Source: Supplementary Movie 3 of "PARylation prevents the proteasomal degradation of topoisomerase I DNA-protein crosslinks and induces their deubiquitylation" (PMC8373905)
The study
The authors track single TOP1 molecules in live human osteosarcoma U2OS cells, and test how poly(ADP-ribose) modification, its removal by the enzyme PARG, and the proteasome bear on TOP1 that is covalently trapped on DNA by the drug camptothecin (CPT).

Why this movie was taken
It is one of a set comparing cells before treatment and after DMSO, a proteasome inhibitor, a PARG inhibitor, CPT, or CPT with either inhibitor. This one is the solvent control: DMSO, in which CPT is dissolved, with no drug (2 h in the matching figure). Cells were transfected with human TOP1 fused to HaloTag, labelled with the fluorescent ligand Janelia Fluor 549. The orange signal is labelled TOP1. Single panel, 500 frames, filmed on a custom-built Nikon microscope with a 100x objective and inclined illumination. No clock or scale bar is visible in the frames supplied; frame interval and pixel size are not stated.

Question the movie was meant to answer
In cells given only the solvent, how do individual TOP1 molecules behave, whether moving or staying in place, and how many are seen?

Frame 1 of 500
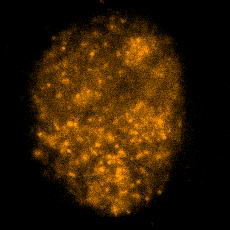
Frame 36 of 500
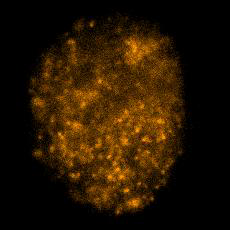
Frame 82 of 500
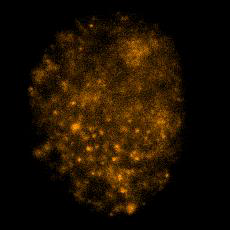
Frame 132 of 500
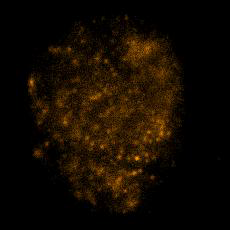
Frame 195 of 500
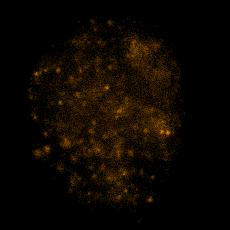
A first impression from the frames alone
One interior neighbourhood repeatedly regains TOP1 after long quiet stretches. Seen: TOP1 is compact or elongated here around frames 43-82, is occupied only intermittently mid-movie, and is bright again at 384-400 and 485-500. Earlier tracking put occupancy at about 73% of frames, against a typical 23% for interior places of the same size. Known: TOP1 is recruited where polymerases generate torsion. Inference: the changes in brightness and shape fit successive visits by different molecules better than one held molecule. That would make this a long-lived hub of torsional demand in an undrugged cell, such as a transcription cluster or a fragile locus. The site was chosen because it recurs, so selection bias is real.

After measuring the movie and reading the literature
A small lasting TOP1-rich patch, not bursts
In this one nucleus, one patch about a micrometre wide stays richer in the enzyme TOP1 than its surroundings through about ten seconds, as the two probable nucleoli also do, so it is better read as a standing compartment of unknown identity than as a site that repeatedly empties and refills.

What cannot be answered comes first: no nucleolar or transcription marker and only one colour were imaged, so the cause of this patch and whether its molecules exchange are untested. Everything below concerns one patch in one nucleus.

The reader noticed a real place but misdescribed its behaviour. Near x 75, y 128 a compact TOP1 spot is present in about 64% of frames, against 13% at a typical interior place. It does not fall quiet for long: the longest spot-free run is 16 frames, about 0.3 s at 20 ms per frame. Occupancy itself is weak evidence, because randomly scattered tracks reach up to 0.70.

Steadiness is the stronger finding. The patch is richer than its surroundings in 20 of 20 time bins. Shuffling bins did not reproduce this in 400 or in 2,000 trials. Choosing places on frames 1-170 alone, it ranked second and was still 1.35-fold enriched later. The first-ranked place also persisted, so lasting unevenness is not unique to it. Only both probable nucleoli and an edge blob share enrichment above 1.1 in every bin.

Until frame 482 it is wider than a single spot. In mid-movie frames without a compact spot it is still 1.22-fold brighter than its ring, above all 1,200 random points; early and late the same test is weaker, at the 97th-99th percentile. Episodes centre up to 6 px apart, and the last is a sharp, nearly still spot. One held molecule therefore fits poorly; a loose aggregate or out-of-focus material remains possible.

The dramatic late returns are largely what few surviving fluorophores would give, magnified by a display that clips a third of interior pixels to zero; with an estimated black level restored, 50-frame enrichment is 1.3-1.8. Against my reading, the patch looks nearly empty around frames 435-460 and varies more than the nucleoli.

A torsional hub is thus possible but unsupported, and ten seconds cannot show long life. I prefer a small third nucleolus, by resemblance only. In live fly cells Top1 gathers in nucleoli and at some other loci, so what remains new is a single human example. Four of five other movies hold some lasting patch, but none can be matched to this one, and the before-treatment movie has none. The paper pools tracks and maps no fixed sites. A fibrillarin or Pol II marker with two-colour TOP1 would settle it.

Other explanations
1) Recurrent bursts at a torsional or Pol II hub: for, discontinuous episodes and a trough at 435-475; against, no gap beyond 16 frames and enrichment in 20 of 20 bins. Mechanism untested; 10 s cannot show long life. A standing Pol II or repeat-locus cluster ~17%.
2) Chance maximum: for, occupancy lies within null; against, 0 of 400 and 0 of 2,000 for persistence. These nulls break spatial structure in time, so they reject 'no fixed structure', not 'ordinary lasting unevenness' (early/late map correlation 0.56 across the nucleus). ~8%.
3) One held or blinking molecule, or an aggregate of overexpressed tagged protein: for, sharp spot at 482-500, broad object before; against single molecule, width and 6-px (~0.7 µm) shifts. Loose aggregate not excluded. ~12%.
4) Out-of-focus bound molecules: sigma 5.1-5.5 px in frames 201-380 fits; no z data, so contribution unknown.
5) Drift/splicing/compression: shift mostly <1 px, nominally 2.3 px in frames 351-400; no identical frames; block compression visible. Limits shape claims, does not make a lasting patch.

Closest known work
PMC8661406 (opened, passages), nearest: live Top1-GFP in Drosophila is enriched in Fibrillarin-positive nucleoli with puncta, and forms foci at loci beyond active rDNA. Same: standing Top1-rich foci in undrugged live cells. Differs: fly, ensemble GFP. Left as new: only one human-cell example seen at single-spot resolution over ~10 s, identity unknown.
PMC4095940 (opened, passages): P-TEFb revisits neighbouring sites as a local explorer; so recurrence needs no recruitment burst. Differs: other protein.
PMC8373905 (opened): source, same data, no such analysis.
PMC10250379 (abstract only): recurrent hotspots from trajectories at plasma membrane; method precedent.
PMC10575591 (abstract only): TOP1/BRD4 and pause release; background only.

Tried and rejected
Occupancy as decisive: rejected, within null. Rising late contrast as biology: rejected, mostly black-level clipping. Long quiet gaps: not found. Early shape change: unreadable through crowding and compression. Matching patches across movies: rejected, unstable fits and no marker. Counting visits as molecules: rejected, simple linking merges crowded molecules early. Floor as firm in all windows: rejected, only frames 120-340 clear. Open-literature search did not surface human TOP1 photobleaching papers, so prior art may be missed.

